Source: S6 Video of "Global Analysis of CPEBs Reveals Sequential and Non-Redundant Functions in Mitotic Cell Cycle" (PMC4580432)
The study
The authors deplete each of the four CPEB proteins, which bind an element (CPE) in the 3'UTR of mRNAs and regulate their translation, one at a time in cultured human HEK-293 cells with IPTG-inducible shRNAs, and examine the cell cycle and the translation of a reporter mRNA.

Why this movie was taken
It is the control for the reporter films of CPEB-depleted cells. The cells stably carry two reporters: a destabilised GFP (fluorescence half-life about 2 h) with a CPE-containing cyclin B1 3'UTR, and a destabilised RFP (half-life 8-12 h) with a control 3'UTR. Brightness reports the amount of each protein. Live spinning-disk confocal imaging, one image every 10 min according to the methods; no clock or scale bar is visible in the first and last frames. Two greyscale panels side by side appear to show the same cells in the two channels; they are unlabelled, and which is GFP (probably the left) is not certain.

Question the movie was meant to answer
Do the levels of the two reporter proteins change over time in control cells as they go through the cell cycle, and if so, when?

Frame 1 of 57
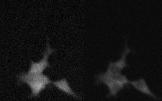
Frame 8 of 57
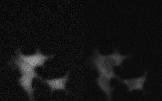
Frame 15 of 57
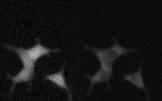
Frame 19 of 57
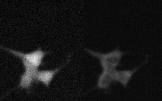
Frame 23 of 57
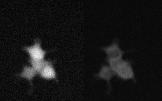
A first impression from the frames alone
The early rise of GFP over RFP may need no CPE-specific regulation: the two protein lifetimes could produce it. The notes report that by about 4 h summed GFP rose by nearly half and RFP by about a sixth, which was read as strong translation of the CPE-bearing mRNA. Suppose instead that both synthesis rates rose together by about 60% near the start. A 2 h half-life protein would cover about three quarters of its rise in 4 h (about +45%), and a 10 h half-life protein about a quarter (about +15%). Those values are close to the measured ones. Recovery from plating or medium change, or general growth, could give such a shared rise. The GFP/RFP ratio alone therefore cannot assign the early gain to the CPE. This assumes both proteins were near steady state at the start and ignores fluorophore maturation. The film of the reporter without the CPE, in which GFP is said to fall, argues against it, but it shows a different small group.

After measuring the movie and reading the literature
Unequal protein lifetimes blur a translation reporter's reading
In one film of a small cell group, a short-lived green reporter gained about three times more than a long-lived red one before the first division, and the film cannot tell whether this reflects the regulatory element or a shared rise in protein production seen through different protein lifetimes.

The tests that would settle this could not be run: protein decay measured in these cells, swapped fluorophores, and many sister cells with a mutant UTR. One test that I first took as decisive came out against me and is stated below.

The observation holds in one control film of at least three cells. Summed GFP rises to 1.44 and RFP to 1.15 of the start by frame 25, and in one isolated cell green/red rises from 1.64 to 2.05. Clipping is minor in this window. The reader's arithmetic is right: GFP needs a 58% step in synthesis and RFP 53-75%.

Matching two endpoints with one number is a weak test. In time, RFP lags about 1.7 h and a single shared step fits poorly. A free-form shared synthesis curve nevertheless fits frames 1-25 as well as separate curves at 8-10 h half-life; at 12 h, or with assumed maturation, or at 10 h extended to frame 28, separate curves win. So the ratio in this film alone cannot assign the gain to the CPE. Ordinary growth also accounts for the red endpoint, leaving about a third extra GFP synthesis.

The CPE-mutant film (one film, about three cells) shows the opposite: RFP gains while GFP barely changes. With both proteins starting at steady state a shared curve fails there. But if RFP may start at 20-27% of steady state, the shared model fits better than separate curves do, and the RFP gain shrinks from about 35% to 15% when the first three frames are left out of the baseline. The mutant film therefore favours CPE dependence without excluding the alternative.

The knockdown films are mixed. The CPEB1-depleted clump is flat. One CPEB2-depleted cell still doubles its core GFP with RFP up 23%, and one CPEB4-depleted cell brightens nearly in parallel in both; these are core intensities and may reflect shape.

In the paper, Fig 4 shows phase-dependent poly(A) on CPE-bearing GFP mRNA, supporting regulation. Fig 3B, read by eye, shows mutant GFP rising as much proportionally as control from asynchronous to peak, but less after release. The red FACS plot and other S1 pictures could not be displayed. RFP is not constant in the films, against the text.

Using unequal lifetimes to read timing is established (TransTimer). What remains is a modest identifiability caveat for this film. Mechanism is untested; I put the no-CPE reading at about 0.3 and its strongest form at 0.27.

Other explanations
1. Shared rise of both synthesis rates seen through 2 h and 8-12 h lifetimes, no CPE needed (about 30%). For: endpoints match; a flexible shared curve fits the control to frame 25 as well as separate curves (BIC 81.3 against 86.8 at 8 h, 83.3 against 86.8 at 10 h); G/R returns to 0.97 of its start by frame 57; the CPEB2 cell. Against: at 12 h half-life separate curves win (86.8 against 94.2) unless RFP starts off steady state (85.6); the single step misses the lag (chi2 134, 47 dof); with assumed maturation (about 0.4 and 0.7 h half-times) separate curves win (94.9 against 104.4), as they do at 10 h to frame 28 (88.0 against 113.5); a 60% step predicts RFP 1.25-1.33 at frame 57, measured 1.59; the mutant film needs an extreme starting state. 
2. Red-specific effects (starting state, earlier bleaching, slow maturation), about 15%. For: early RFP gain differs between films and the free-start fit to the mutant film. Against: the control fit wants RFP at 0.90-1.03 of steady state. 
3. Geometry, focus or display scaling as the cause of the ratio, about 5%. Totals fall 15-20% in both channels on rounding in the mutant film, so single-channel changes of that size are unsafe; gamma is untestable.

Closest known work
Nearest: PMC6660218 (opened), TransTimer: 2 h green with slower red from one promoter, and a synthesis-decay model in which green leads and the ratio reports time since switching. Same principle; deliberate, transcriptional, in flies. 
PMC5626736 (opened): destabilised GFP sensors in mammalian cells, measured 1.7 h half-life in the model, and mutated-site controls. 
PMC2877006, PMC4725204 (openings only): kinetic models of reporters and timers. 
PMC4580432 (source, opened). What is left as new is only the application: numbers showing that this film's ratio is not decisive.

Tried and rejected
Single shared step (chi2 134) and ramp (depends on half-life). Half-life scan: shared curve works for 2/8, 2.5/12, 3/12 h, fails at 20 h unless GFP is long-lived. First-draft exclusion of shared synthesis in the mutant film: overturned by letting RFP start off steady state. CPEB3 tracking merged neighbours; upper-cell core ratios mix thickness and misregistration; neither used. CPEB2 and CPEB4 values are core brightness in a fixed disc, not totals, so cell shape may contribute. Fits past frame 28 dropped for clipping. Searches found no published lifetime critique of CPE reporters.

